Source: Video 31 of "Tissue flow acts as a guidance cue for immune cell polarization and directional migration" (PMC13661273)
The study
The authors examine how embryonic myeloid (EM) cells, the first immune cells of Xenopus laevis embryos, move out from the anterior ventral blood island, and whether the surrounding ectoderm matters. They use cultured explants, live embryos, optogenetics and modelling.

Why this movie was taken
It belongs to the mechanical constraint experiments. Stage-18 embryos are placed in a plasticine mould whose end is blocked to limit elongation, under a glass coverslip, in medium with tricaine. Ectoderm is magenta and EM cells are orange (EM cells in this set are labelled with fluorescent dextran; the ectoderm label is not stated for this movie). Top row: ectoderm with tracking overlay (left), EM cells (right). Bottom row: apparently the matching outlines and tracks alone; the paper does not describe this layout. The printed clock runs from 0 to 1127 min over 162 frames, about 7 min apart. Scale bar 200 µm. The identification rests on the caption number, file order and colours.

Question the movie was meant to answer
How do ectodermal cells and EM cells each move over time in an embryo whose elongation is restricted?

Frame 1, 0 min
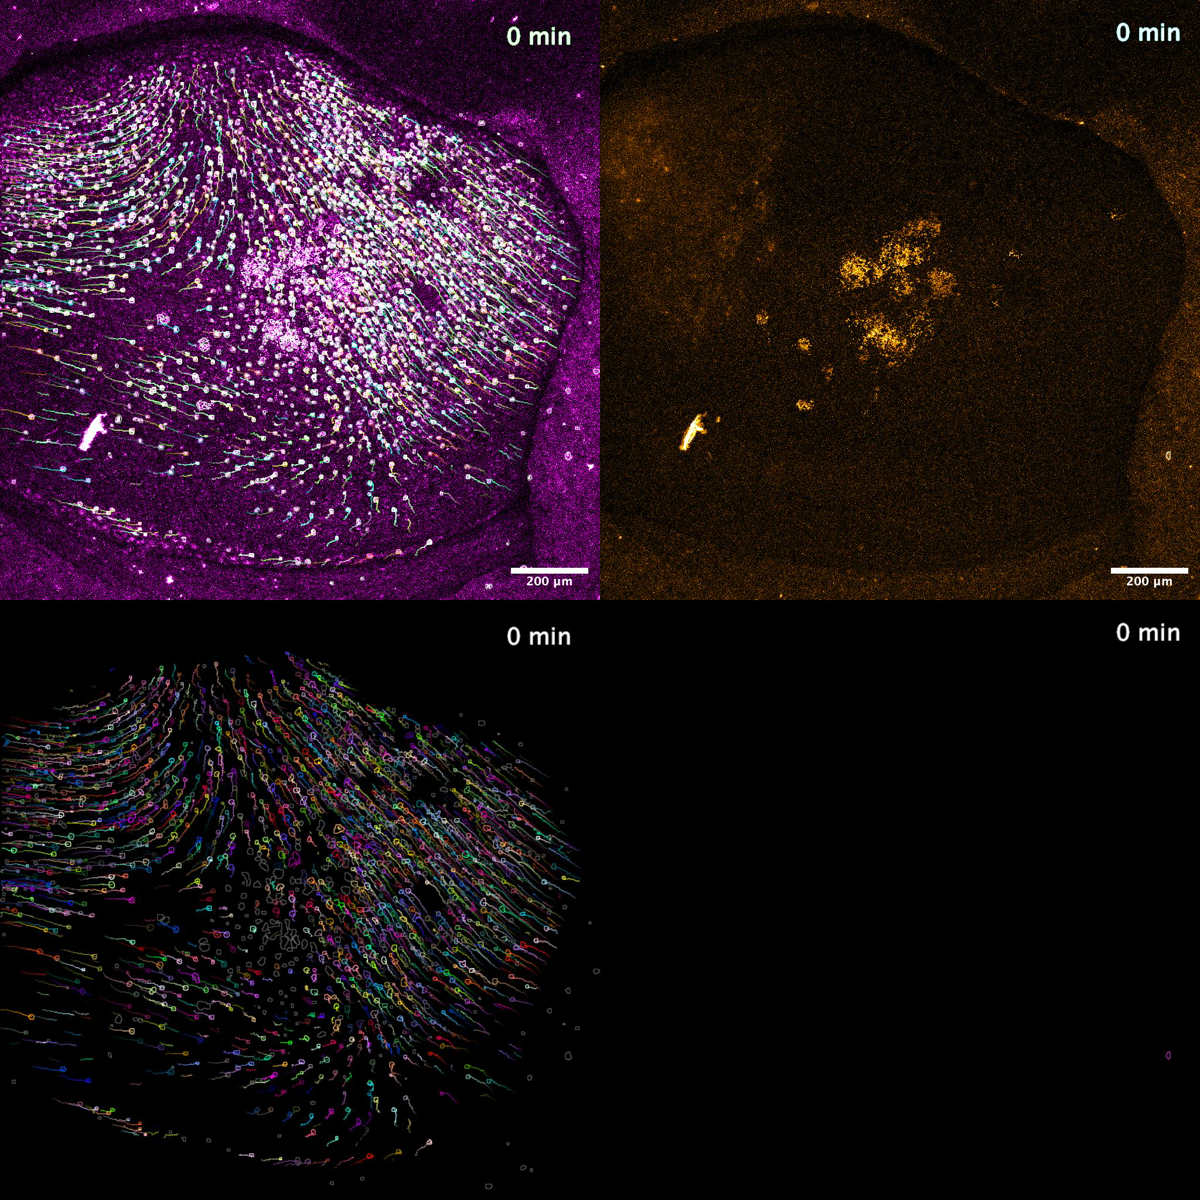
This is a late-neurula Xenopus embryo in which two populations lie close together. The ectoderm is an epithelial sheet covering the embryo. Beneath it, the embryonic myeloid (EM) cells form in the anterior ventral blood island, a patch of ventral mesoderm. From other work, these cells leave the island and spread through the embryo before a functional vasculature is established (PMC13607135). At the same time, the body axis normally lengthens, and the ectoderm must move and stretch to keep it covered. The blocked mould restricts that lengthening, testing whether EM dispersal depends on normal ectodermal movement or tissue mechanics, or whether the cells can spread on their own. Tricaine suppresses muscle twitching, so displacement should reflect tissue and cell movement.

At the start, no compact dextran-labelled cell stands out as a migrating EM cell. The embryo's dextran signal is a diffuse haze under one flank, probably out-of-focus labelled tissue. The brightest objects, several grainy clusters near the centre and a rod, look less like cells: the clusters are speckled, lack clear cell outlines and appear in the ectoderm channel too, so they may be stuck debris or stray label. Ectodermal cells, seen as many small, probably nuclear, spots, cover the whole field. Neighbouring cells have nearly parallel paths that fan out in different directions, indicating coordinated sheet movement. Because paths are already drawn at 0 min, they probably show displacement still to come, so they cannot be read as past movement.

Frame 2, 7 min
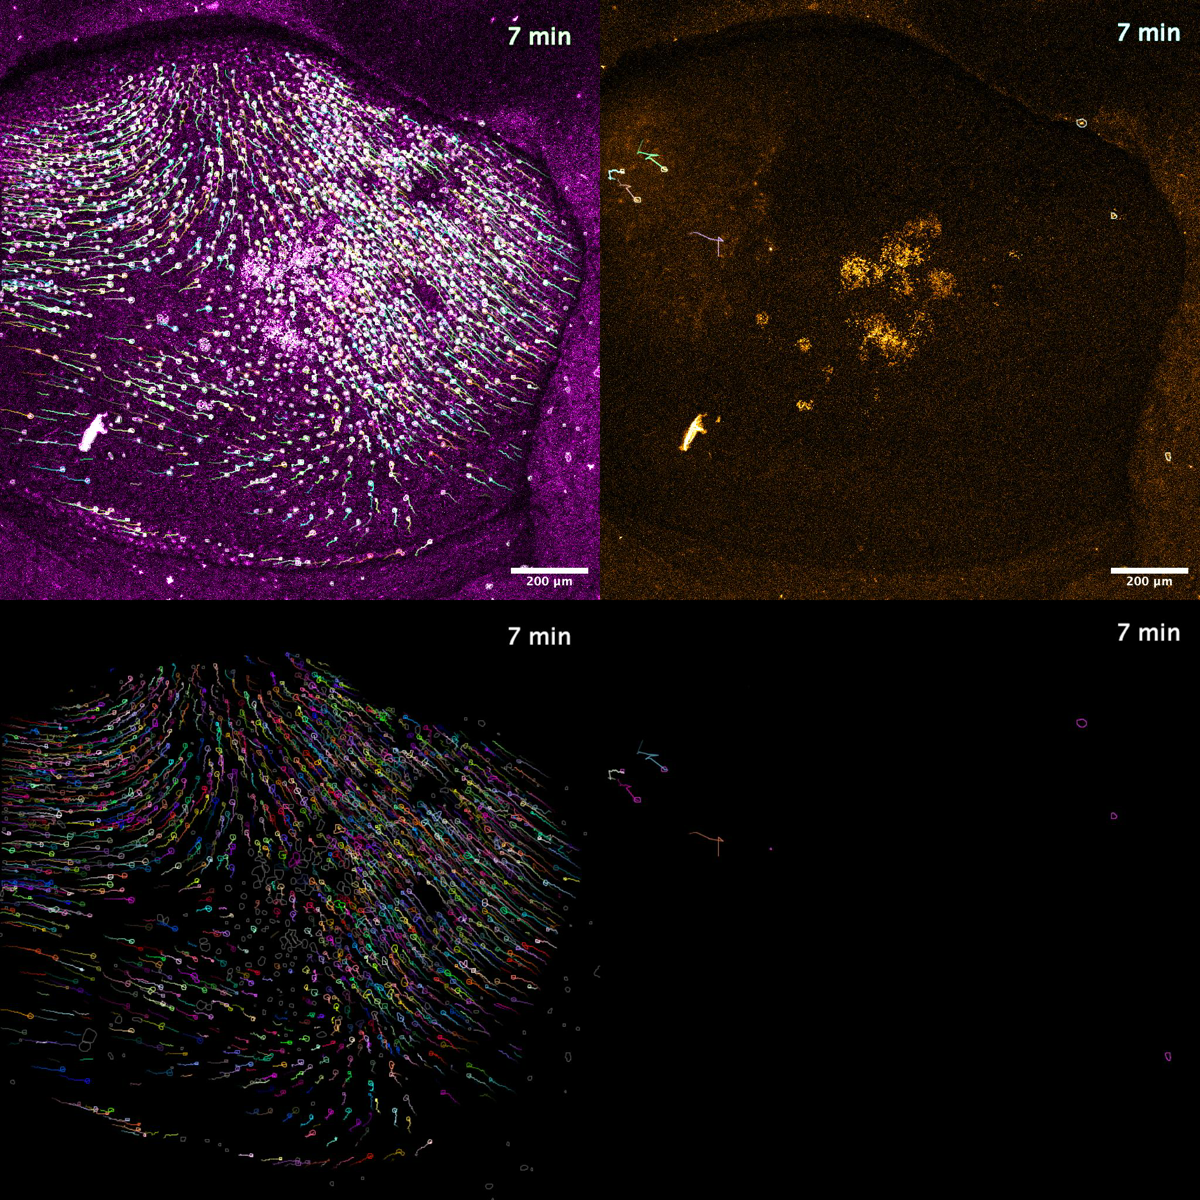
The ectoderm is already flowing, slowly enough that one interval barely shows it. Its cells keep their neighbours and shift by only about 3-4 µm in seven minutes, less than a nuclear width, moving apart in opposite directions on the two sides of the field. That is roughly 0.5 µm/min, so a cohesive epithelium deforming at this rate needs hours, not minutes, to change shape visibly.

No EM cell can yet be followed. A few tracks now appear in the dextran channel, in the hazy labelled zone and near or beyond the embryo's edge, but their jagged paths jump between faint specks, so most probably link background. The bright grainy clusters do not change, and no track is drawn on them. One interval is too short to say anything about restraint of elongation or EM migration. The ectodermal paths are much longer than the distance moved so far, supporting the reading that they anticipate later displacement.

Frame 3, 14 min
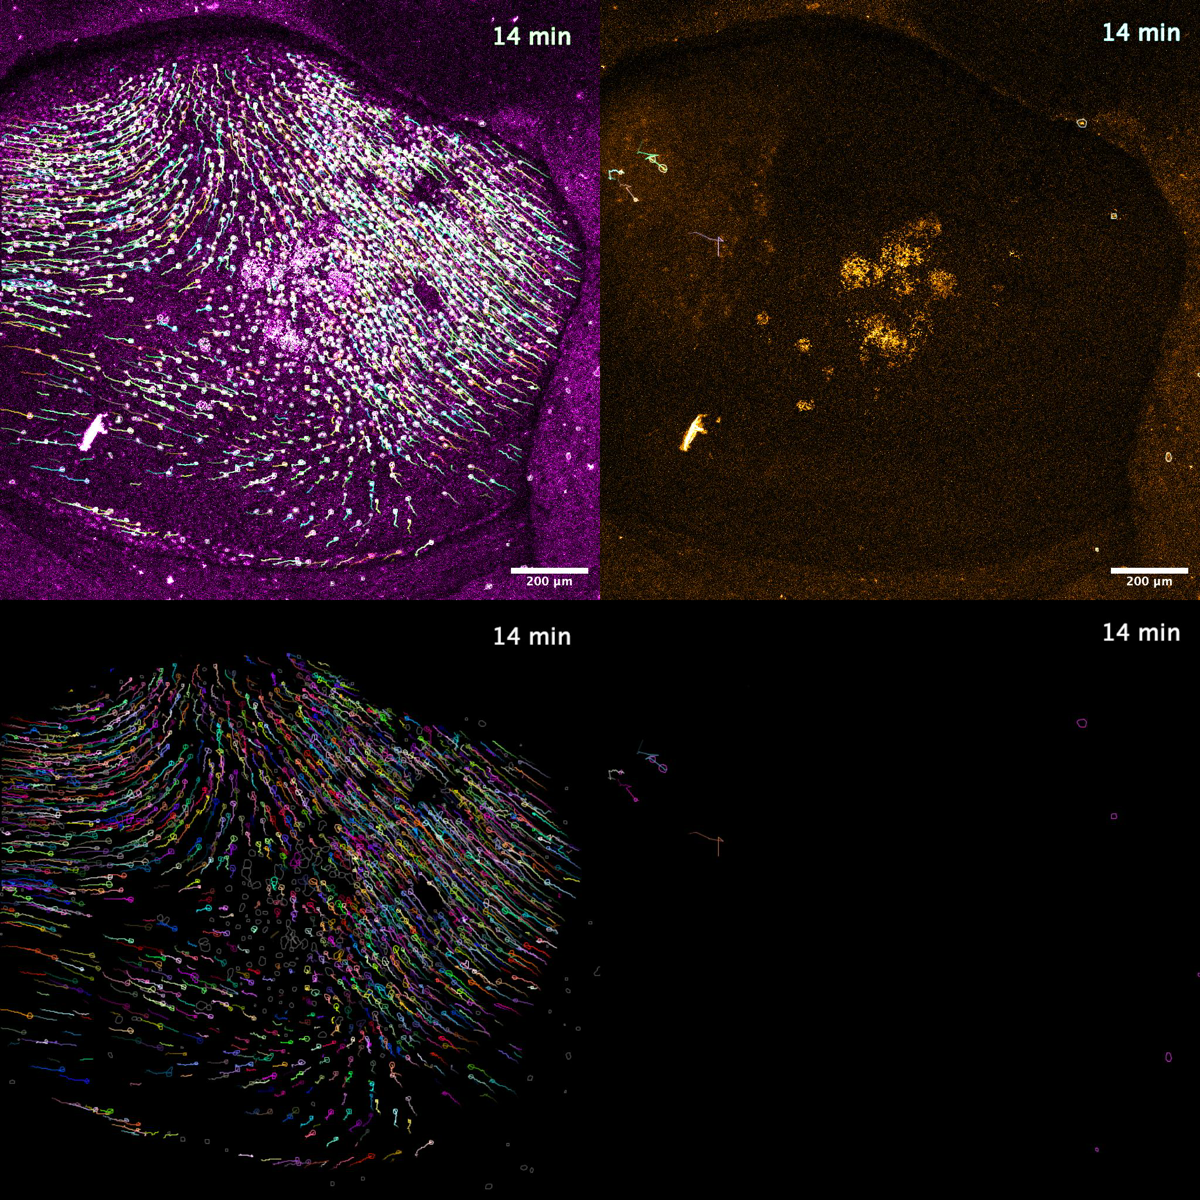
The ectoderm keeps flowing at the same slow pace, its cells now about 6-8 µm from where they began on both sides of the field, in opposite directions. Neighbours stay together, as expected of an epithelium held by cell junctions. The sheet is therefore in motion from the start of the recording, and the blocked end has not prevented that.

Most ectodermal cells still sit near the starting ends of their paths. If those paths do show later movement, the sheet will spread away from its middle in opposing directions. Over the central grainy clusters, many outlines remain unlinked to tracks, which fits the clusters' own signal being segmented in the ectoderm channel, so the sparse tracking there should not be read as stationary ectoderm.

No compact dextran-labelled cell can be recognised yet, only haze and faint specks, so the movie offers no measure of EM motility at this time.

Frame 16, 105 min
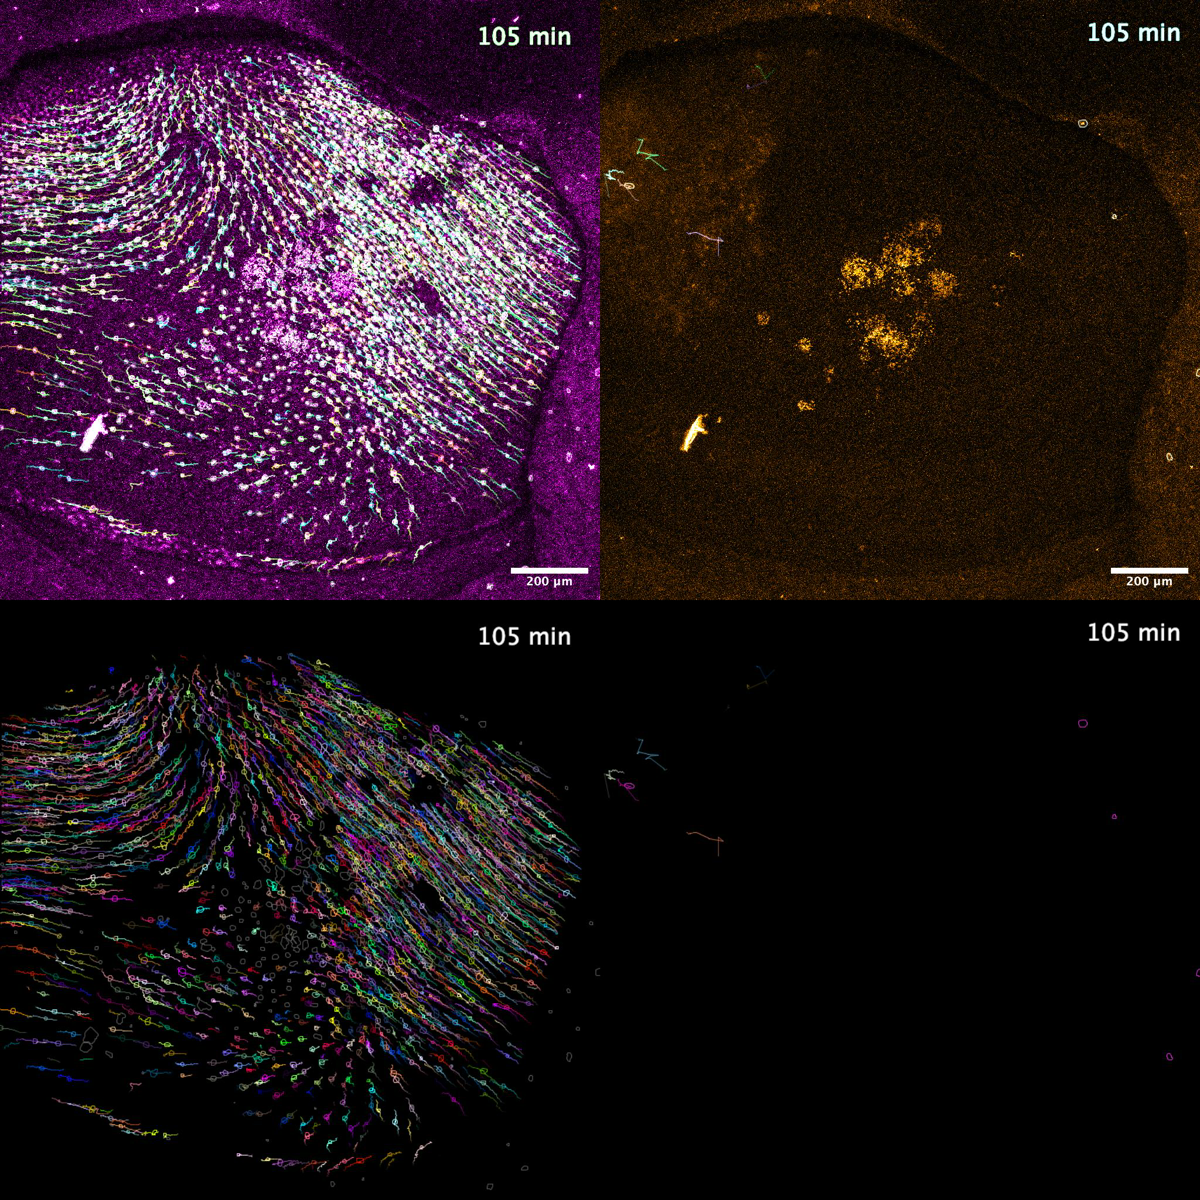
The ectoderm is flowing as a sheet, at its fastest of about 0.5-0.6 µm/min, while no EM cell is yet visible beneath it. Most ectodermal spots have advanced from the starting ends of their paths to partway along them, gradually and alongside their neighbours; at the measured speed that is roughly 50 µm. This supports the earlier reading that the paths showed movement to come. Cells enter from one edge, and the stream then splits, part towards the crowded flank and part the opposite way. A patch of sheet followed where the streams part expands by nearly a tenth, as expected if neighbours are drawn apart there.

The embryo's visible outline hardly changes, so the blocked end has not stopped the ectoderm from flowing within it. Forces from dorsal tissues or cell rearrangement in the epithelium probably drive this flow, but neither is visible here.

The grainy central clusters stay exactly as fixed as the inert rod while ectodermal cells move past them. They are probably debris or label stuck outside the moving tissue, and their stillness says nothing about EM cells. In the hazy dextran zone only faint specks are tracked, so EM migration has not been seen to begin.

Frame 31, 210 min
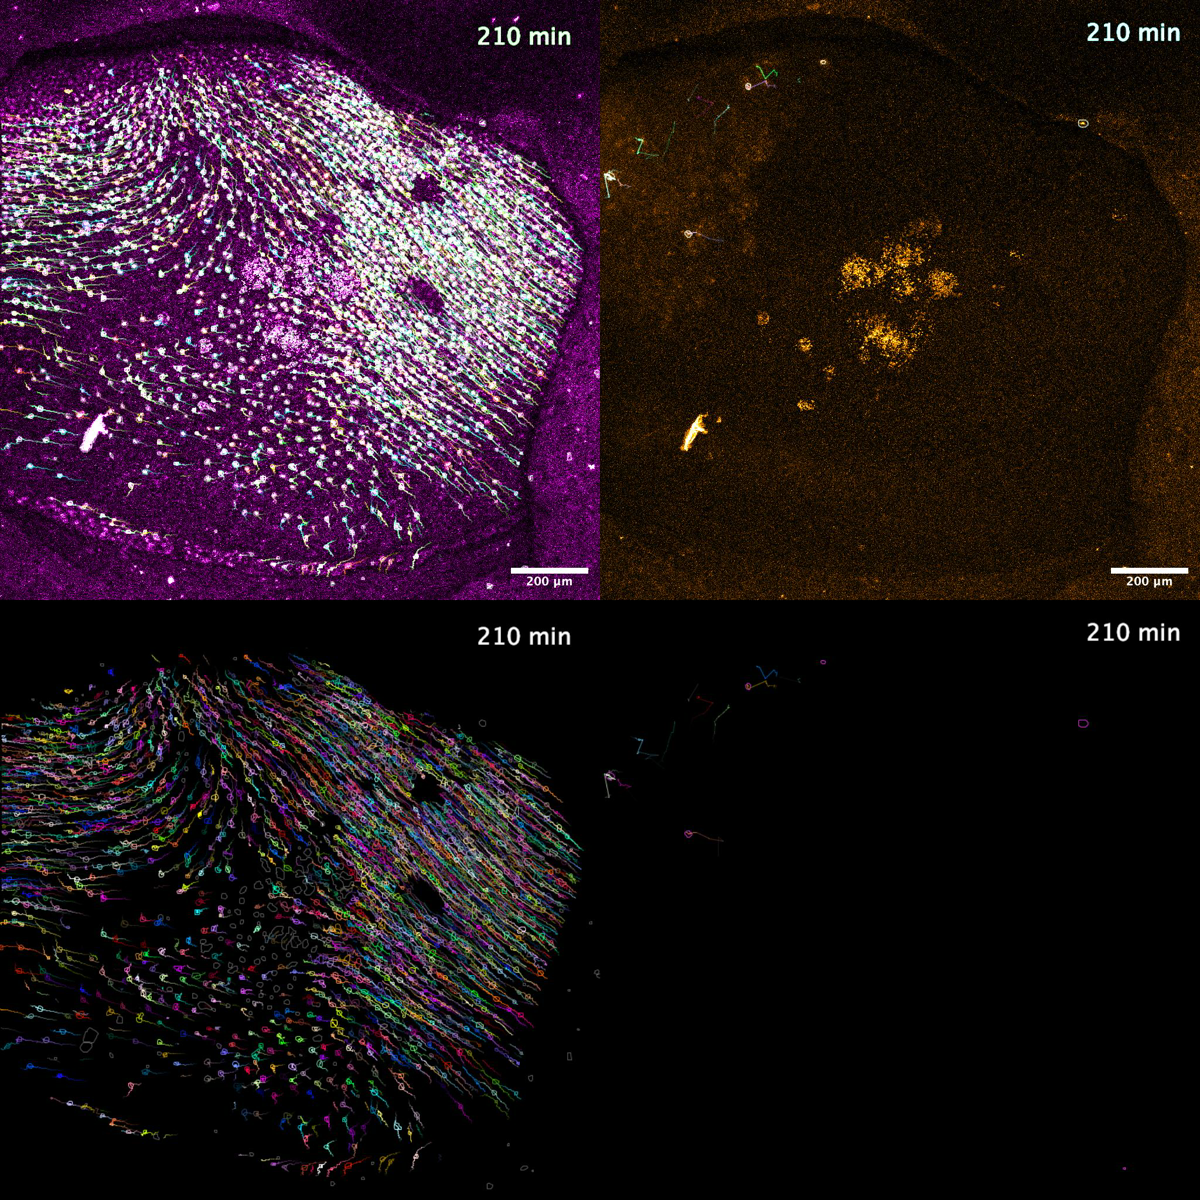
The ectoderm keeps flowing as a connected sheet, but one side is already slowing. On the densely populated flank, cells hold about 0.5 µm/min along long, parallel paths. In the opposite streams the speed falls from about 0.6 to about 0.4 µm/min, and in the sparser zone beyond them to 0.1-0.2 µm/min. A patch followed where the streams diverge has now expanded by about 15% since the start, so the epithelium is being stretched there, probably by cell-shape change and rearrangement, although cell borders are not visible. Many ectodermal cells remain mid-path, so the paths probably show a moving time window, and position along them does not measure how much movement remains.

The central clusters keep their positions and grain as the sheet slides past, consistent with stationary debris or stray label. In the hazy dextran zone a few faint specks come and go, but none yet becomes a compact body that can be followed, so EM cells have still not visibly begun to migrate. They may be too immature, too deep to see, or held by the constrained environment; this embryo alone cannot decide.

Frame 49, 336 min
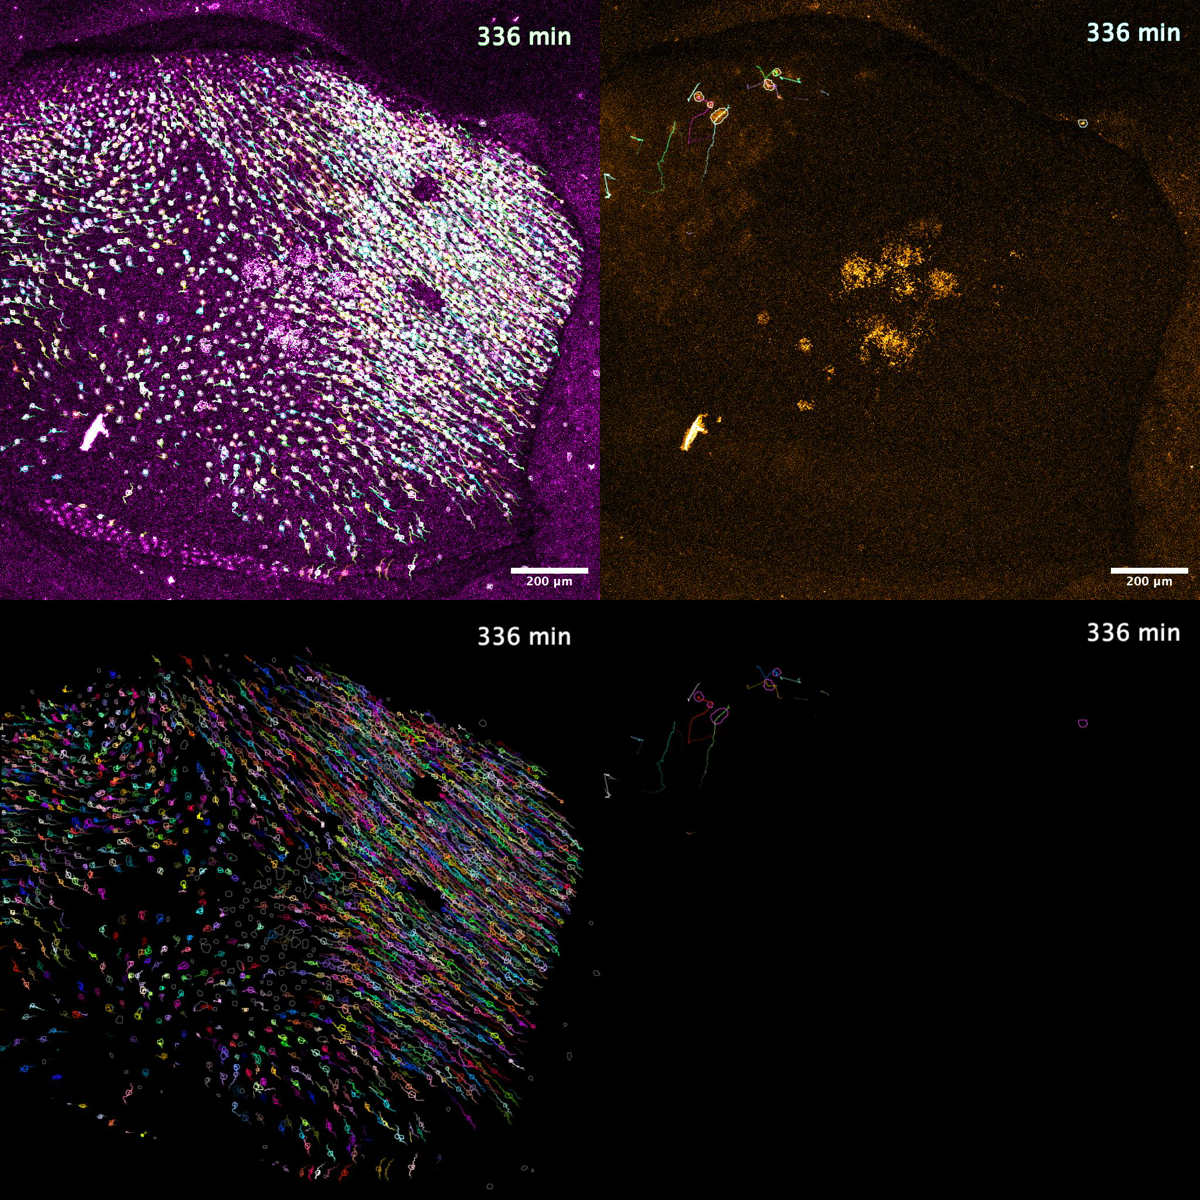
The first compact dextran-labelled bodies, probably EM cells, come into view while the ectodermal flow becomes lopsided. From about 280-300 min, a bright body roughly 40-50 µm long emerges at the margin of the hazy labelled zone and starts to move inward from the embryo's edge, averaging about 0.7 µm/min, with fainter ones near it. It brightens from the haze, so it is probably rising into focus from labelled tissue below; its departure from the blood island is not seen. This fits the expected timing: in other work, macrophages begin to migrate by about stage 22 (PMC3157588), which a stage-18 embryo should reach within several hours, though the temperature is not given.

On the densely populated flank, ectodermal cells still move together along long, parallel paths at about 0.4-0.5 µm/min. On the opposite side the curved streams drop to about 0.1 µm/min or less, and paths there shorten progressively, so this part of the sheet is slowing rather than merely changing course. The sparse zone has also widened as spots become fewer, probably because the epithelium has spread there, although lost detection could contribute. The blocked end may be resisting flow on one side, but normal developmental slowing could look the same.

